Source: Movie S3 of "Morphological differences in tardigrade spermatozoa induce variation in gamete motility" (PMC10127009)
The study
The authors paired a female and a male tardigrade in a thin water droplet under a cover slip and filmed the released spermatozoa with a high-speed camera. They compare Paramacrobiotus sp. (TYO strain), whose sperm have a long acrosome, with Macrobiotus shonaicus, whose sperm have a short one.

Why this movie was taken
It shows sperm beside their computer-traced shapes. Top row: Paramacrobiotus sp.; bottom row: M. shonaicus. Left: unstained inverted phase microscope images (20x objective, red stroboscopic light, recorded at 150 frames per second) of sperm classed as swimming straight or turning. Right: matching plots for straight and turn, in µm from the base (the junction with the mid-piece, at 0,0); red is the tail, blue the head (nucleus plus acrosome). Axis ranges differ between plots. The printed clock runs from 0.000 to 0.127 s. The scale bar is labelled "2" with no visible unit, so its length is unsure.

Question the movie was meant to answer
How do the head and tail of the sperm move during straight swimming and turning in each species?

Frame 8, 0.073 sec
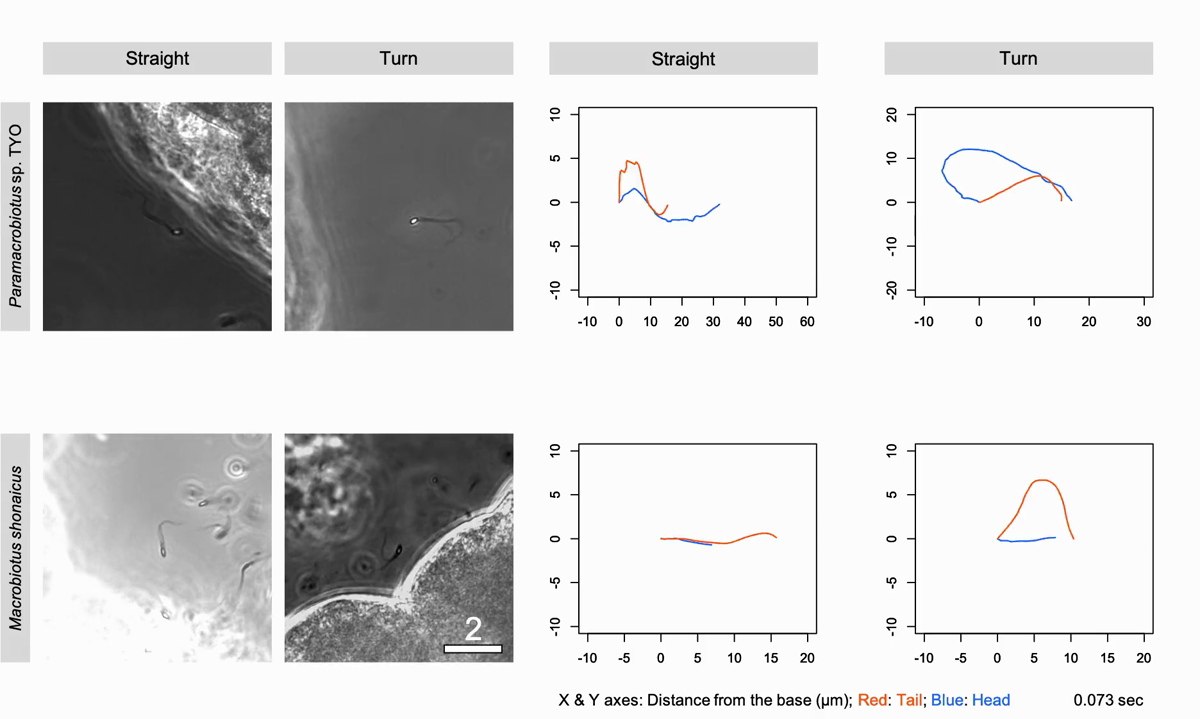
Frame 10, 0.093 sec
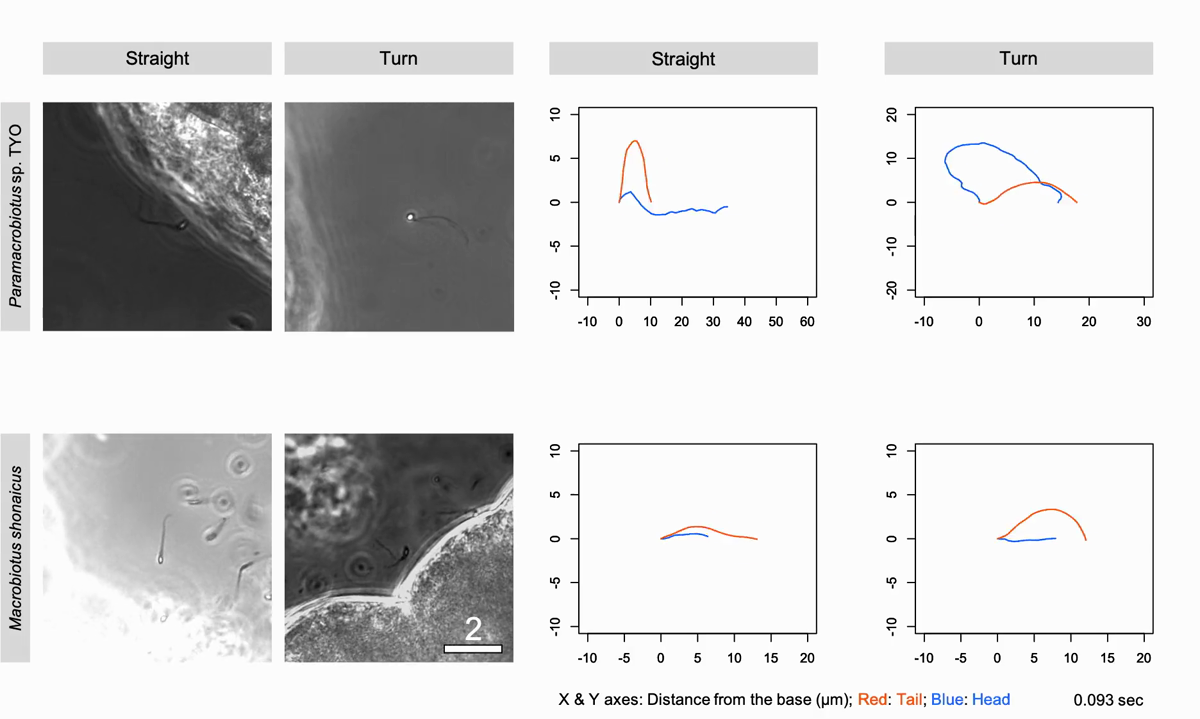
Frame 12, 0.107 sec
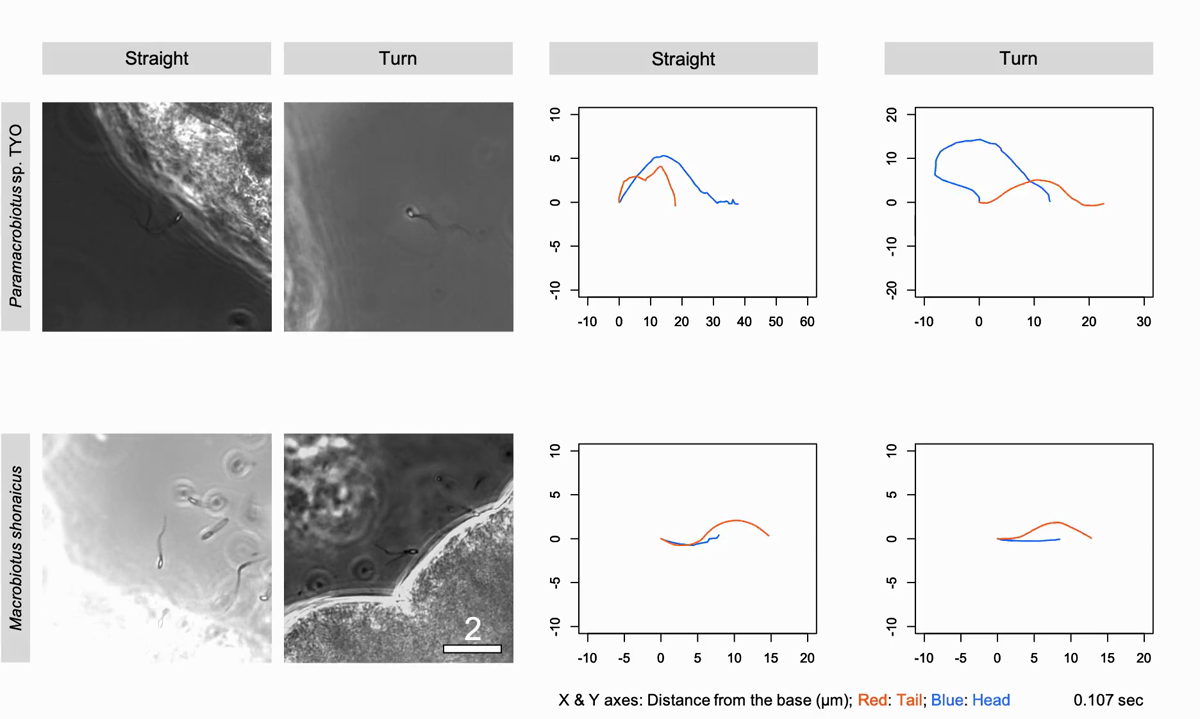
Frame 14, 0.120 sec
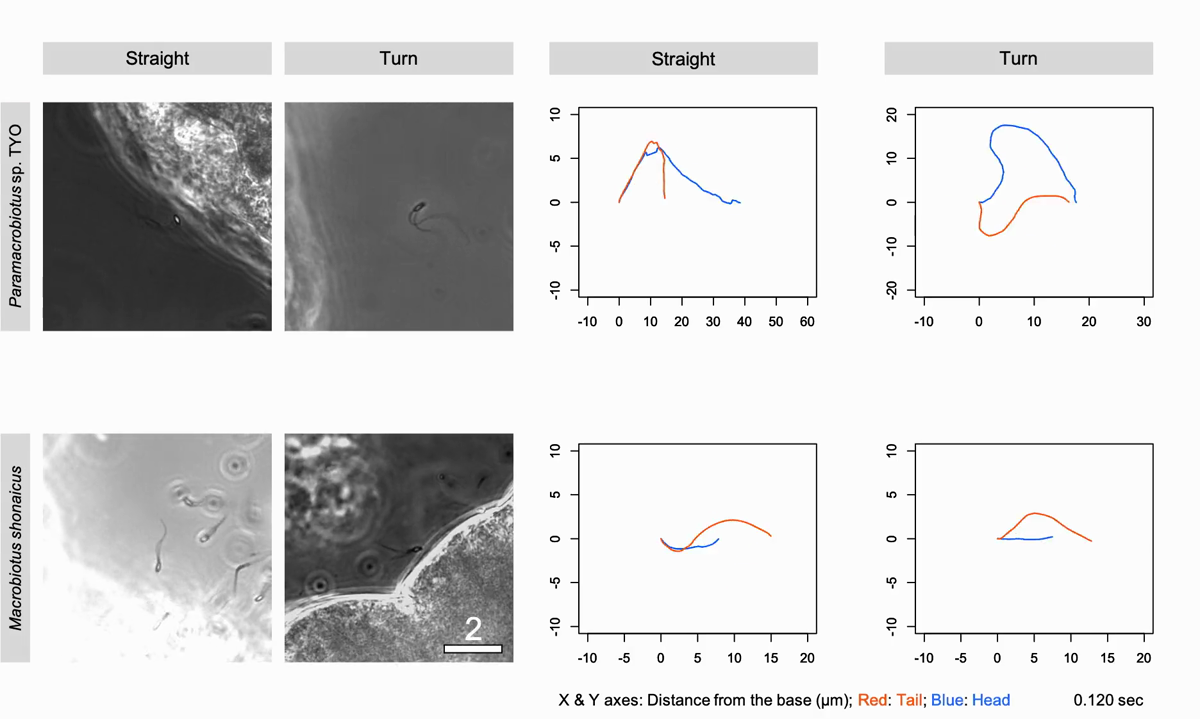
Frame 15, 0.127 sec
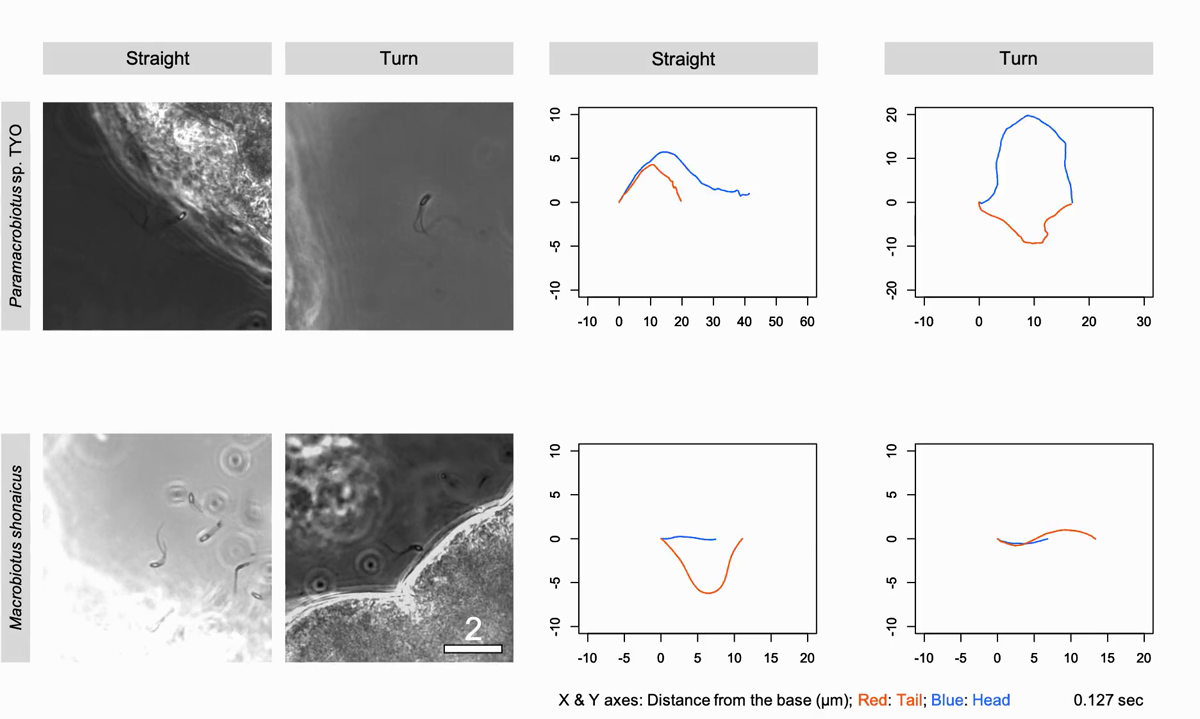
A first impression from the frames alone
The long head bends mostly over the stretch that lies beside the tail, and there the head and tail traces almost coincide. Seen: at 0.100 and 0.120 s the first roughly 10 µm of the head and tail traces nearly overlie. At 0.087–0.127 s the head's main bend stays within about 15–20 µm of the base, close to the tail's reach, and the rest of the head is comparatively flat. The head bend grows as it moves out (0.093–0.107 s). Established: a passive filament shaken only at its base in viscous fluid generally loses amplitude outward. Inference: the tail may drive the head along its length by close hydrodynamic coupling, contact or adhesion, so the two act for a while like a two-stranded flagellum. The earlier notes considered only rocking at the mid-piece. Caveats: head and tail are each plotted on their own axis, overlap may confuse tracing, and at 0.067 s an older head bend lies beyond the tail tip.

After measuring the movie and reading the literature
Matching sperm head and tail curves mislead
In one filmed tardigrade sperm the plotted head and tail curves sometimes lie on top of each other, but each curve was turned onto its own axis, so the overlap does not show that the two strands were touching.

Tardigrade sperm swim with the mid-piece in front; the active tail and the long head both trail behind it, so the strands naturally lie near one another. The first reader saw the plotted head and tail curves of one straight-swimming Paramacrobiotus sperm nearly coincide and asked whether the tail drives the head along its side.

The curves do coincide on the plot at 0.100 and 0.120 s, to within about 1 µm over the first 12 µm of tail. But the plot is not a picture of where the strands were. The base-tip line lies on the x axis for the head in 15 of 15 frames and nearly so for the tail in 13 of 15, matching the paper's 'normalized waveforms'. Each strand was laid on its own axis.

The raw frames agree that the overlap is not a measure of closeness. Frames 10 and 13, plotted more than 5 µm apart, show one line in 6 of 6 sections; frame 11, plotted as coincident, shows two in 5 of 6; frame 14 shows two in 2 of 6. Against this, frame 15 is close in both. Over all 15 frames the relation is weak and not significant (rho -0.32, p=0.24), so I claim only that plotted closeness does not predict real closeness. I also could not show that the single line in frames 10 and 13 contains both strands. Curvature, which rotation cannot change, does not match in frames 9-15 (r=-0.25), although over 15 frames it is weakly positive (0.33) with very variable signs.

The head does bend more near its base, as a smooth decline rather than a step at the tail's reach, and Figs 4 and 5 already plot that decline. Nucleus and tail are about equally long here, so either could set the bend zone. A growing bend does not demand sideways driving: a filament rocked at its base does the same on its own chord. That model decays too fast mid-head, so added drive or a stiffness gradient remains open. In M. shonaicus, two sperm, the head hardly bends beside a strongly beating tail, perhaps only because it is stiff.

What remains is a modest lead: the strands may meet and part each beat in two beats of one sperm, and Fig 1E looks similar. An edge-on view or a strand too faint to see could do the same, and the other two movies cannot resolve it. The coincidence is judged a plotting artefact; coupling is untested.

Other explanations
1. Hydrodynamic coupling or contact along the strand as main driver, about 15%. FOR: single unresolved line in frames 10 and 13 (0 of 6 sections split) and frames 1, 4, 7; weakly positive curvature correlation over 15 frames; base-rocked model falls short mid-head. AGAINST: strands split in 5 of 6 sections in frames 11 and 12; no curvature match in frames 9-15; in M. shonaicus (1 straight, 1 turning sperm) the head moves little beside a longer tail (mean maximum 0.6 against 2.6 µm and 0.7 against 3.0), though a stiff nucleus could explain that.
2. Permanent adhesion, about 3%. AGAINST: strands apart in frames 2, 11 and 12 and in Fig 1E.
3. Edge-on view merging two separate strands, about 40% as the cause of the raw merging. FOR: the mid-piece image changes between round and elongated. Not tested: no depth information.
4. One strand invisible rather than merged in frames 10 and 13. Not excluded: summed darkness is inconclusive.
5. Material gradient: nucleus (0-21 µm by the authors' definition) and tail (about 20 µm traced) are equally long, so this sperm cannot separate them.
6. Tracing mix-up in faint frames 14 and 15. Not excluded.

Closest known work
Nearest: PMC10127009 (opened), same movie; plots the proximal-to-distal head curvature and states tail-led motion. Left as new: only the untreated question of whether the strands meet and part each beat. PMC4113993 (opened, passages): fluid coupling alone synchronizes two Volvox flagella on separate cells, more strongly when close (11 pairs). Same: coupling of neighbouring filaments. Differs: two active flagella, not one active tail and the head of the same cell. PMC11257277 (search result only, not opened): volvocine sperm packets with several flagella. Seven searches found no other tardigrade sperm motility study.

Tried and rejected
First automatic tail traces jumped onto the head curve in frames 2, 8 and 13 and were redone. Overlaying plotted traces on raw frames gave no clear scale and no clear frame offset (best +1 frame 3.79, +3 3.75, zero 3.68), so a small mismatch between image and plot is not excluded. Counting strands on circles failed near bright tissue. A profile count with a darkness threshold missed the visible split in frame 2 and was replaced. A general inverse relation of plotted and raw separation, tested over 15 frames, was not significant and is not claimed. Integrated darkness failed to tell one strand from two. A check was a script error.

